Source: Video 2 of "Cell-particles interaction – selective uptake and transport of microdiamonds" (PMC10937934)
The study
The authors add microdiamonds or latex beads to cultured mouse embryonic fibroblasts (MEF 3T3), film the cells live or fix and stain them, and ask how particles are handled by cells and what part myosin-II, myosin-X and the cytoskeleton play.

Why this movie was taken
It is a live experiment with both particle types in the same dish at similar concentration (5 µg/mL). No inhibitor is mentioned for it. Both particles are about 1 µm, carboxylated and pre-coated with serum. Red is the fluorescence of nitrogen-vacancy centres in the microdiamonds; green is the latex beads. The cell is seen in the grey transmitted-light image, with no stated fluorescent label. Single panel, widefield microscope, 40x oil objective, 37 °C and 5% CO2. One frame every 1.5 min; the printed clock runs from 0 to 144 min. The paper does not clearly say how long after particle addition the clock starts. Scale bar 10 µm.

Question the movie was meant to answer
What does a cell do with each of the two particle types lying near it, and does its behaviour differ between them?

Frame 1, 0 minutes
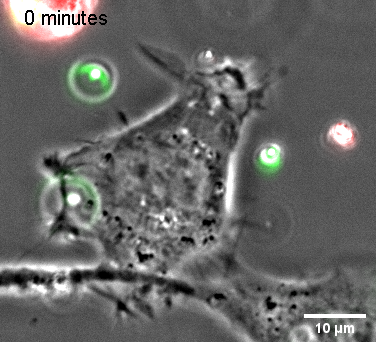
A mouse embryonic fibroblast is spread on the dish among serum-coated latex beads and microdiamonds, most of which it has not yet reached. In fibroblasts generally, Arp2/3-driven actin pushes out lamellipodia and ruffles, filopodia (often carrying myosin-X at their tips) probe further out, and myosin-II contracts the cortex and pulls on adhesions. Adsorbed serum proteins such as fibronectin or vitronectin could let integrins grip a particle, which the cell might then drag in, engulf or release. With both carboxylated particles in one dish, the movie tests whether the material changes that outcome.

The cell looks active and under tension: its edges bow inward between anchored corners, and thick dark folds at one corner suggest ruffling. Dark granules, probably lipid droplets or other organelles, surround the paler central region, likely the nucleus. At another corner, a branched protrusion overlaps a latex bead, the best candidate for existing contact, although the bead's defocused halo leaves its height, and so attachment or uptake, unresolved. A second latex bead lies about 5 µm off the opposite flank, with a microdiamond roughly 10 µm beyond it; another bead and a large, microdiamond-rich aggregate lie off the bead-contacting side. Neighbouring cells below could compete for particles.

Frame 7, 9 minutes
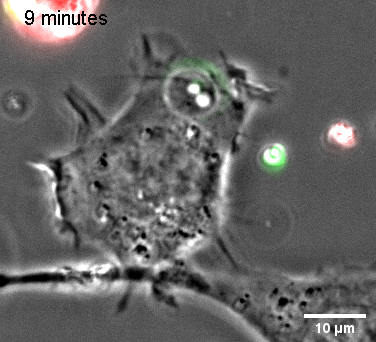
The fibroblast is remodelling its edge quickly but has not captured a particle. Its upper arm has spread into a broader lamella, partly filling the inward-bowed margin beside it, while the bead-side corner has changed from a branched protrusion to a wider ruffling front. Folds and spikes reshape within a minute or two, as expected for actin assembly that pushes out membrane which then folds back where adhesion is weak. The flank facing the settled bead and microdiamond stays smooth and concave, probably held by an actomyosin cable between adhesions.

The bead I called the best contact candidate was gone by the next time point, so it was probably drifting above the cell. Other latex beads also came and went, one briefly beside the margin, so the defocused pair now over the upper lamella is not evidence of uptake. The settled bead crept about half a micrometre away from the cell, while the microdiamond stayed put. Latex is much less dense than diamond and stays suspended more easily, so this difference need not reflect cell preference.

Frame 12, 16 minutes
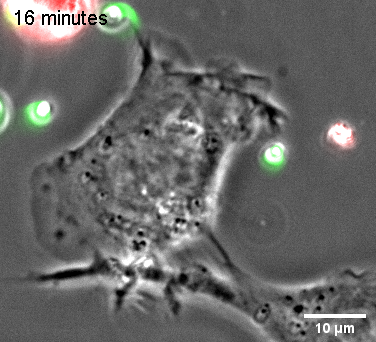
The fibroblast is now spreading with a stable front on one side and reaching toward particles on the other, but it has still captured neither type. On the flank away from the settled pair, folded ruffles give way in the last minutes to a broad, thin lamellipodium about 4 µm beyond the old edge; probably new adhesions now hold what previously folded back. The opposite corner's ruffling front advances to within about 2-3 µm of the settled bead, yet bead and microdiamond stay put. From 12 minutes a thin process also points toward the microdiamond aggregate. The bead now at its end has only just appeared, so attachment is unproven.

The bead pair over the lamella did not stay, which supports drift; the bright spot persisting nearby lacks latex fluorescence and is probably a vesicle. Below, a neighbour's long process shortens, fastest at the end, leaving a thin strand: probably myosin-II-driven tail retraction as adhesions release.

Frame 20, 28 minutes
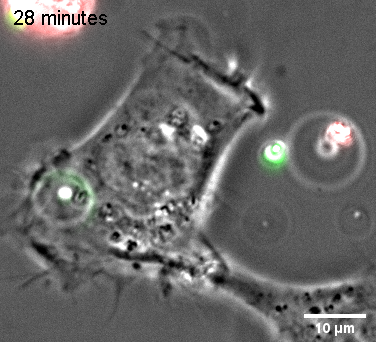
The fibroblast is cycling its edge rather than advancing steadily, and neither particle type is visibly captured. The lamellipodium I called stable spread further and folded by 18 minutes, then withdrew several micrometres by 21; by 24-28 minutes a thin, spiky sheet had re-formed there. Probably its adhesions never matured, so actomyosin pulled the sheet back before Arp2/3-driven protrusion resumed. The neighbour's process below keeps shortening, possibly freeing substrate for spreading.

The process aimed at the aggregate also withdrew, and its bead was gone by 18 minutes, so that contact was not a lasting capture. The ruffling corner pulled back to about 5 µm from the settled bead, while bead and microdiamond stayed put. Another bead met the opposite margin at 21 minutes but was gone by 22; the defocused one now over that lamella is probably suspended above it.

Bright, non-fluorescent vesicles have grown prominent between the upper ruffles and nucleus. They are probably macropinosomes, fluid trapped by closing ruffles, though no closure is resolved.

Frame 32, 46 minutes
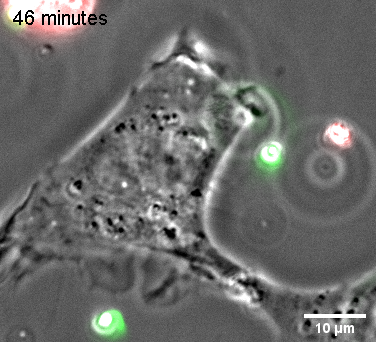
The fibroblast is polarising away from the settled bead and microdiamond, probably because adhesions hold at one corner better than at the others. On the far side, a broad spiky lamella at 31 minutes becomes a drawn-out corner with taut edges by 37 and is still extended at 46. The opposite end narrows from a wide ruffled front to a point.

The corner near the settled pair still probes. A thin spike about 7-8 µm long passes the bead by 40 minutes, stopping roughly 5 µm short of the microdiamond. By 43 a thicker spike points elsewhere, and by 46 both are gone. Neither particle approaches steadily, so this looks like untargeted exploration, probably by bundled actin.

The defocused bead over the far lamella left by 31 minutes, supporting drift; the one now over the near corner has only just appeared. The bright vesicles dwindle, consistent with macropinosomes shrinking or leaving focus. The neighbour's granular end retreats about 6-7 µm, while the margin spanning the two cells becomes a smooth arc, suggesting they remain mechanically attached.

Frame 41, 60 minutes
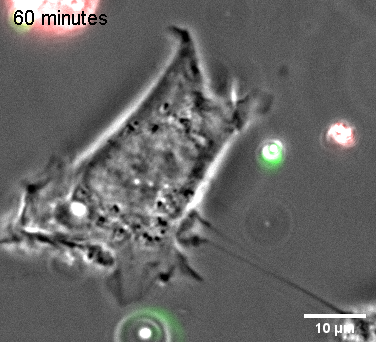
The two fibroblasts come apart, probably because both contract until their junction yields. The shared bridge thins from about 51 to 57 minutes as the neighbour's granular end creeps away. Between 57 and 60 that end springs back about 13 µm, leaving only thin, straight strands, which supports my reading of mechanical attachment. They are probably retraction fibres or membrane tethers. The concave margin straightens as its anchor goes, and the freed corner puts out spikes and a thin fan, as expected when contact is lost and actin assembly resumes.

The far lamella withdraws and piles into folds. At 57 minutes ruffles ring a patch there; by 60 a large bright vesicle lacking latex fluorescence sits nearby, possibly a new macropinosome, though its closure was not seen.

The near corner keeps extending and replacing spikes, yet the settled bead and microdiamond stay put. Beads over that corner and the neighbour left within minutes, so neither particle type has been captured.

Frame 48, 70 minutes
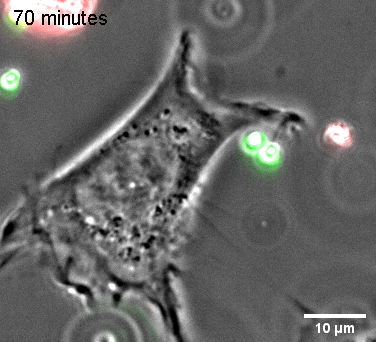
The fibroblast now sends its most persistent protrusion past the settled latex bead toward the microdiamond, but captures neither. From about 63 minutes the near corner's spikes give way to one process, roughly 12 µm long by 66; its tip then hovers about 2.5-4.5 µm from the microdiamond. By 69-70 membrane webs its base and the tip ruffles, suggesting bundled actin giving way to a branched network. My earlier reading of polarisation away from this pair was premature. Chance orientation is still possible. A second latex bead appears against the first at 70, close to the margin; contact is unproven.

The strands to the neighbour become too faint to follow along their middle by 66-67 minutes, but thin pieces persist at both ends to 70. The cell bodies are apart, yet a fine tether or retraction fibre may remain. The freed end cycles through spikes and folds; by 70 a thin, ruffled sheet fills the adjacent notch and granules extend further toward it. The large bright vesicle shrinks to small spots within minutes, supporting a macropinosome losing fluid or fragmenting. The bead over that margin at 66 was gone by 67, so it was probably drifting.

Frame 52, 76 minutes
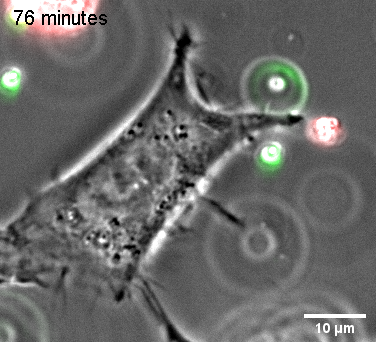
The fibroblast has probably now gripped its first particle, the microdiamond. Until 73 minutes the process hovered short of it and the microdiamond stayed put. By 75 the tip bends down toward it and the microdiamond has already moved about 2 µm, sideways as well as toward the cell; by 76 process and particle have swung back together, leaving the microdiamond about 2.5 µm nearer the cell. Its fluorescence also rises about 40% at 76, while the latex bead's hardly changes, as if it rolled or changed height. The settled latex bead barely moves, so stage drift does not explain this. Probably receptors such as integrins bind the serum coat and couple it to moving actin or myosin-driven retraction. A small gap remains visible at the tip, so any link is too thin to resolve; uptake is not shown. A large suspended body drifts past at 75, so a push from the medium cannot be fully excluded.

The second latex bead left by 72 minutes, so it was not held. The first sits closer to the cell than the microdiamond but is still not pulled, perhaps simply because no protrusion has engaged it.

Elsewhere the far lamella spreads out of view, while the strand at the lower corner thins. A new spike from the flank grows from about 5 to 8 µm in 1.5 minutes, consistent with rapid actin bundling.

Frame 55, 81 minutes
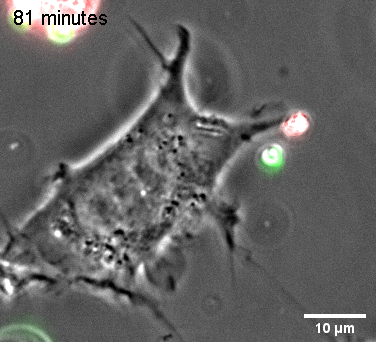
The fibroblast is now pulling the microdiamond in, which confirms the grip I inferred at 76 minutes. The particle moves about 5.5 µm toward the cell, fastest at first (nearly 3 µm by 78 minutes, then about 1.5 µm per step). The gap at the tip is gone by 79 minutes, when the dark process meets the particle directly. Probably the serum coat is bound by adhesion receptors coupled to rearward actin flow, with myosin-II shortening the process; the movie cannot separate these. The microdiamond is still outside the cell body.

The settled latex bead is not carried off, although at 79 minutes a side branch reaches and overlaps it, then withdraws by 81. While overlapped the bead sits about 0.5 µm nearer the cell, and it is back in place once the branch leaves; this is close to the measurement noise. Lack of contact may therefore not explain its immobility: the branch may have passed above it, gripped only weakly, or been unable to dislodge it. Another latex bead beside the microdiamond at 78 was gone by 79, so it was not held.

Elsewhere the flank spike bends, thickens and gains a ruffled base, the upper arm grows a thin spike nearly 10 µm long, and the lower margin folds into ridges.

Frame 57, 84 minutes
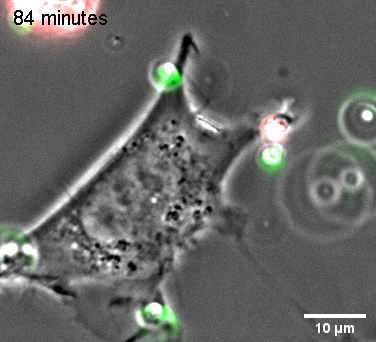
The fibroblast keeps hauling the microdiamond in and now seems to move it along the protrusion instead of holding it at the tip. The particle travels about 1.5 µm by 82 minutes, then nearly 3 µm by 84, reaching the end of a broadened lamella. Meanwhile the dark process extends past it at 82, and folds ruffle on its far side at 84. Inward transport while membrane lies further out favours coupling to rearward actin flow over simple shortening of the process, though myosin-II may contribute. The folds could be starting to wrap the particle, but engulfment is not resolved.

The settled latex bead stays in place even with the microdiamond now almost alongside, so the pull is local to the gripped particle. Newly arrived latex beads overlap the upper arm and other margins at 84; given earlier drifters, these are not yet captures.

Elsewhere the flank and upper-arm spikes collapse by 82 minutes, the far margin smooths, and the folded lower edge gives way to a thin sheet by 84, so protrusion is being redistributed.

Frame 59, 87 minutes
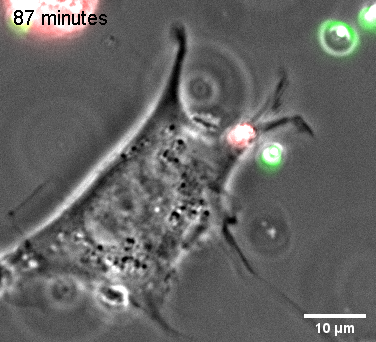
The fibroblast transports the microdiamond onto its lamella while still pushing membrane out beyond it. The particle travels about 5 µm inward in 3 minutes, about 3 µm in the first step and 2 µm in the second, reaching the edge of the cell body. Meanwhile one spike ahead of it at 85 minutes becomes two processes, each roughly 9-10 µm long, by 87. Opposite movements in the same region strengthen the case for coupling to rearward actin flow. The mean of about 1.7 µm/min fits: beads bound to 3T3 lamellipodia move at about 2.8 µm/min on average, as fast as the actin beneath, and blebbistatin slows them only slightly (PMC5299216). Myosin-II could still contribute here. Whether the particle is on the surface or engulfed remains unresolved.

The settled latex bead stays put although the microdiamond has passed it and processes extend nearby. The beads overlapping the upper arm and lower margins were gone by 85 minutes, so they were not captured.

Elsewhere, a flank process thickens along the older fine strand, possibly reusing it as a track. A bright-rimmed structure without latex fluorescence appears at the lower margin, perhaps a ruffle closing into a macropinosome.

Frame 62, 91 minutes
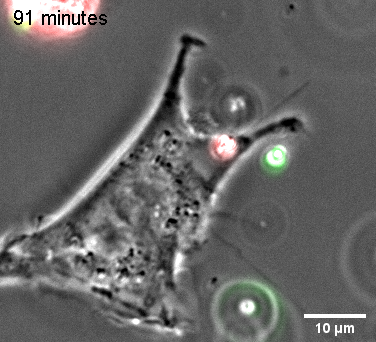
The fibroblast carries the microdiamond deeper into its lamella, but more slowly and unevenly. The particle covers about 4 µm in the 4.5 minutes to 91, roughly half its previous rate, and ends with cell on both sides of it. In spreading fibroblasts, actin flow slows sharply from the lamellipodium into the lamella, where myosin-II is found (PMC2535565), so slower transport fits the same grip meeting slower flow. Drag from wrapping membrane is another possibility. Engulfment is still unproven, since a particle on the upper surface would look the same.

Ahead of it, the two processes come together by 88 minutes and form one thick process by 90, leaving a fine strand, probably a retraction fibre. The settled latex bead beside this process is still not drawn in.

The flank process collapses by 88 minutes, so the reuse of its strand as a track did not last. The lower edge spreads a folded sheet at 90 minutes that compacts into ridges by 91. The bright-rimmed structure shrinks to a spot and disappears by 90, leaving macropinosome formation there unconfirmed.

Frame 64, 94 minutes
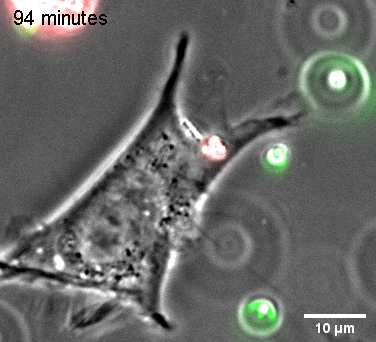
The fibroblast is bringing the microdiamond's inward transport close to a halt. The particle moves about 1.3 µm by 93 minutes but only about 0.3 µm by 94, stopping short of the granule-rich region around the nucleus. This extends the earlier slowdown and fits a grip entering slower lamellar flow; wrapping membrane or a local adhesion could also brake it. Engulfment remains unproven.

Beyond the particle, the thick process is still remodelling: at 93 minutes its tip bends and sends a branch past the settled latex bead, then by 94 a thin veil broadens it. The bead again stays put, so a close pass is not enough to move it. Another bead overlaps the process at 93 but is gone by 94, so it was not captured.

The lower corner compacts into bright ruffles by 93, then extends a narrow tip while folds fan outward beside a straight dark ridge by 94. Probably contraction and fresh actin-driven protrusion alternate there. A bright vesicle near that edge lacks latex fluorescence; its origin is unclear.

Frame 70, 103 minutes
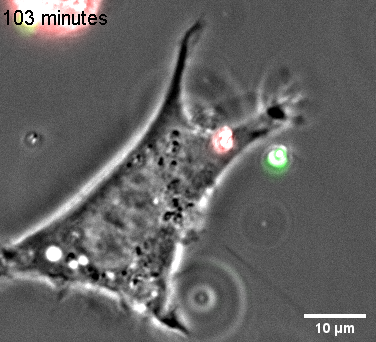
The fibroblast has stopped hauling the microdiamond inward and now seems to carry it along with its own cytoplasm. The particle is nearly stationary until about 99 minutes, then shifts roughly 2 µm outward by 103. Granules near the upper arm and the nucleus shift the same way, by less, while the settled latex bead stays put. So this looks mostly like the cell body moving, not release, though some slip outward is possible. Engulfment is still unproven.

The bead was tested again: at 100 minutes a spike from the thick process crosses it, but by 102 the spike has swung clear and by 103 it has gone, leaving the bead unmoved. The process's tip meanwhile curls, fans out and refolds.

At the opposite end, vigorous ruffling at 96-97 minutes is followed by a crowd of bright vesicles without latex fluorescence. They are probably macropinosomes, although closure is unresolved. An elongated pair at 102 is replaced by one larger round vesicle at 103, possibly by fusion, as the lower margin settles into a taut arc.

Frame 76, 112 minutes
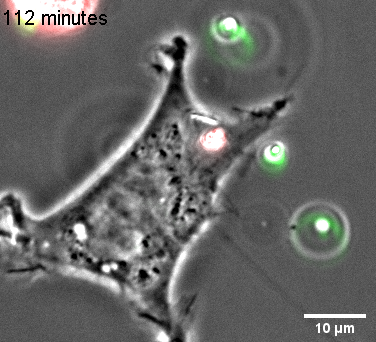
The fibroblast resumes slow inward movement of the microdiamond while sorting fluid-filled vesicles toward its nucleus. The microdiamond first slips nearly 1 µm further outward by 105 minutes and stays there, then moves about 1-1.5 µm inward relative to the settled latex bead, mostly after 108 minutes. Nearby granules do not clearly follow, so this step looks more like local transport than cell-body movement. Actin flow on the surface or carriage of an internalised particle would both fit. A straight, bright, non-fluorescent cleft lies beside it through this interval, perhaps fluid trapped under a fold. Similar bright lines have come and gone at this corner since about 51 minutes, before the particle was gripped, so the cleft is not evidence that membrane is wrapping it.

The largest vesicle travels about 6 µm to the nuclear edge by 106 minutes, then shrinks and stays there. This fits macropinosome maturation, with probable dynein-driven transport.

At 105 minutes a spike from the near process meets a passing latex bead, but the bead is gone by 106. Others over the cell also leave, and the settled bead remains uncaptured. The lower corner lengthens, while the upper arm fans out spikes, then shortens into a folded knob.

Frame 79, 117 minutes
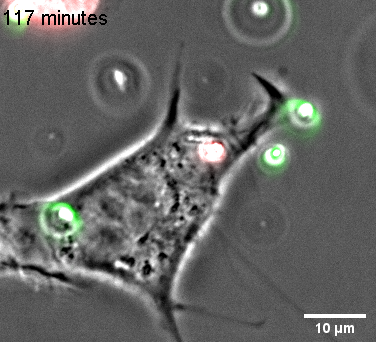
The fibroblast is drawing in its upper arm, and the microdiamond probably rides inward with the contracting cytoplasm. Between 114 and 117 minutes the arm's thick body drains into the cell, leaving a long thin spike whose tip stays nearly as far out. This suggests myosin-II-driven retraction from a still-anchored tip. The microdiamond moves about 1.5 µm inward relative to the settled bead; nearby margin and granules move the same way by about 2 µm, whereas granules deeper beside the nucleus barely shift. Unlike the previous step, this needs no separate particle transport. It also does not distinguish uptake from surface attachment. Dark ridges appear along the bright cleft, supporting membrane folding there.

Protrusion continues elsewhere: the near process fans into folds and then forks, and the lower corner sends out an approximately 11 µm spike that thins to a strand. Latex beads newly overlie the process tip and the far side of the nucleus at 117 minutes, but neither is yet a capture. The settled bead remains uncaptured.

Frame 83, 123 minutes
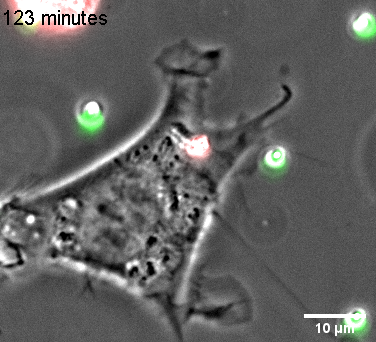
The fibroblast turns spikes into sheets at two corners while the microdiamond creeps further inward. On the upper arm, the anchored spike left by retraction gains a membrane web by 120 minutes, a thin fan by 121, and a folded, ruffling tip on a thicker arm by 123. The lower corner makes a similar fan about 10 µm across with a dark rib. Probably Arp2/3-branched actin fills in around bundled filaments, reusing anchors that survived contraction.

The microdiamond moves about 2.5-3 µm toward the arm's base, while granules deeper beside the nucleus barely shift. The bright cleft turns and stays against it, so particle and membrane fold may be moving together; uptake is still unproven.

At 118 minutes a branch of the near process crosses the settled latex bead. By 120 the branch has shortened to a stub whose tip still touches the bead, and the bead now sits about 1.5 µm nearer the cell. By 121 it is back in place with a second latex bead beside it, which is gone by 123. So the cell probably tugged the bead briefly and lost it, or the bead's own tether drew it back. The bead over the process tip left by 118 and that beside the nucleus by 120; the bright spot remaining there lacks latex fluorescence, so it is probably a vesicle.

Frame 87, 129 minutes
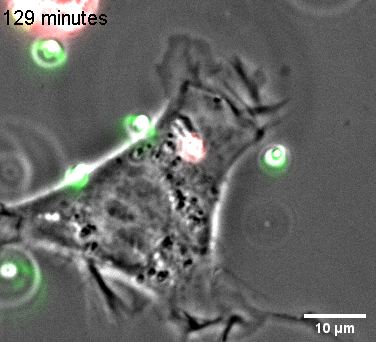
The fibroblast is building a broad leading front around the microdiamond. The notch between the upper arm and near process fills with folds by 124 minutes. By 129 one lamella about 15 µm wide, with ridges and ruffles at its edge, joins them; a granule has entered it. Branched actin has probably filled between the older protrusions. Granules at the narrowing far end shift about 3 µm toward this front and nuclear landmarks about 2 µm, suggesting body advance. The microdiamond creeps only about 0.5-0.7 µm inward, so the cell body now largely closes the gap. The bright cleft fades at 126 minutes and returns by 127; uptake remains unproven.

At 124 minutes fine processes reach the settled latex bead, and it sits nearly 2 µm outward of its place. It is still about 1 µm off at 126, with a spike lying alongside, and back by 127. Having been tugged inward at 120, it has now been displaced both ways by touch without lasting capture; an elastic substrate tether would explain the returns. A different latex bead, probably the one approaching earlier, stays near the far concave margin from 124 to 129. It is the best candidate yet for latex attachment, though unproven; another reaches that margin only at 129.

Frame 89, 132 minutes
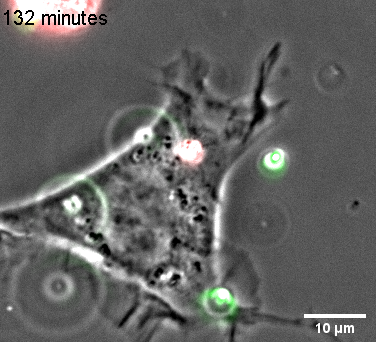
The fibroblast fails to hold its broad front steady and returns to cycles of collapse and regrowth. By 130 minutes the upper fan has crumpled into a dark point and the edge between the two protrusions bows inward. By 132 a ruffled sheet has regrown there, and the near process sends out a thick spike about 11 µm long. Weak new adhesions probably let contraction fold the sheet back before actin assembly rebuilds it. Granules at the narrowing far end move about 1.5-2 µm inward while those nearer the front barely shift, so the rear keeps contracting.

The microdiamond stays almost still relative to the settled latex bead. The bright cleft beside it is still there at 130 minutes and gone by 132. Since this fold has blinked on and off before, it may simply have flattened or left focus, so uptake remains unproven.

The far margin was not a lasting latex attachment site: only one bead remained by 130, and by 132 just two strongly defocused beads, probably suspended, overlie that side. Another overlaps the lower corner only at 132, and the settled bead remains uncaptured.

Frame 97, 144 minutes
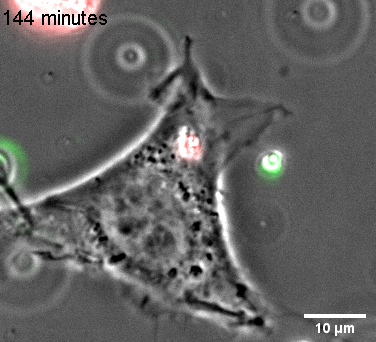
The fibroblast ends the movie still holding the microdiamond, but its grip does not fix the particle in place. The microdiamond shifts about 1.5 µm inward by 136 minutes along with nearby granules, and recovers most of this by 139. It then moves about 1.5 µm toward the upper arm's tip by 144; nearby granules do not clearly follow that last step, so it looks local: slip on the surface or carriage inside would both fit. Its fluorescence rises about 1.7-fold by 138-139, unlike the latex bead's, so it probably rolls or changes height. The bright cleft returns beside it by 136 minutes, so its earlier loss was not permanent closure. Uptake remains unproven.

The front collapses to thin spikes by 136-138 minutes, a veil spreads around the upper spike by 142, and by 144 this folds while a thin web stretches to the near process. Nuclear landmarks shift about 2.5 µm toward the settled bead's flank, probably because contraction outweighs adhesion at the far end.

That bead stays uncaptured, although small loops and a process tip from the facing flank reach it at 138-141 minutes without moving it visibly. Passing beads leave within minutes. One meets a far-end process only at 142-144, so its fate is unknown. One captured microdiamond cannot establish a material preference.

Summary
The fibroblast explores by cycling protrusion and retraction, probably Arp2/3-driven actin assembly opposed by myosin-II contraction and held by short-lived adhesions. From 0 to 60 minutes its ruffles, fans and spikes rebuild repeatedly without capturing a particle, and between 57 and 60 minutes it pulls apart from a neighbour, leaving thin strands. From about 63 minutes one process persists beyond a settled latex bead. It grips the microdiamond at 75-76 minutes and draws it to the cell body's edge by 87, about 14 µm in 10.5 minutes, while new processes grow out beyond it. Transport slows inside the lamella and nearly stops at 94-99 minutes. This fits a serum-coated particle coupled through adhesion receptors to rearward actin flow, though neither receptors nor actin were seen. Later the microdiamond creeps and sometimes reverses, partly as the surrounding cytoplasm shifts. It ends at 144 minutes over the cell, near the base of the upper arm, about 25 µm from its start. The nearby latex bead remains outside.

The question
Partly answered. The cell caught and hauled in the nearby microdiamond (free at 60 minutes, at the cell's edge at 87, within its outline at 112 and 144). The settled latex bead stayed outside throughout, although processes overlapped or touched it at 79, 100, 118-120, 124-127 and 138-141 minutes. At 120 it was pulled about 1.5 µm toward the cell but was back by 121, so contact and force did occur without capture. Passing beads met the cell only briefly; one contact at 142-144 is unresolved. Only one microdiamond was captured here, and it may be a cluster. In the paper's Supplementary Video 10 a second cell likewise draws in microdiamonds while neighbouring settled latex beads stay outside, so the difference is not unique to this cell. Bead tethering to the dish, particle size and chance contact could still explain it without material preference. In this dish most latex drifted past; the paper's sedimentation control reports no significant difference between the particles. The authors describe the outcome as uptake, but in this movie uptake is unproven, because a particle on the upper surface would look the same.

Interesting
1. The cell moved the microdiamond inward at about 1.7 µm/min while pushing processes outward (84-87 minutes), then slowed it to about 0.9 µm/min in the lamella. This could mean the particle passes from fast peripheral actin flow to slower, myosin-dependent flow. Beads on 3T3 lamellipodia move with actin, largely independently of myosin-II (PMC5299216), and a blebbistatin-treated cell in Supplementary Video 5 still gathers microdiamonds. Confidence is moderate. Test: track actin speckles and particle together, with blebbistatin or CK-666.

2. Touch moved the settled bead about 1.5 µm toward the cell at 120 minutes and nearly 2 µm away at 124, and it returned each time within 1.5-3 minutes. An elastic tether to the substrate could hide a real cell pull. Confidence is moderate for the movements, low for the tether. Test: optical tweezers to measure tethering, and beads on a non-adhesive surface.

3. After vigorous ruffling at 96-97 minutes, the cell filled with bright, non-fluorescent vesicles; the largest reached the nuclear edge by 106, then shrank. They are probably macropinosomes, which might share membrane or machinery with particle uptake. Confidence is moderate for identity, low for any link. Test: fluorescent dextran with a macropinocytosis inhibitor, plus dye quenching to separate internal from surface particles.

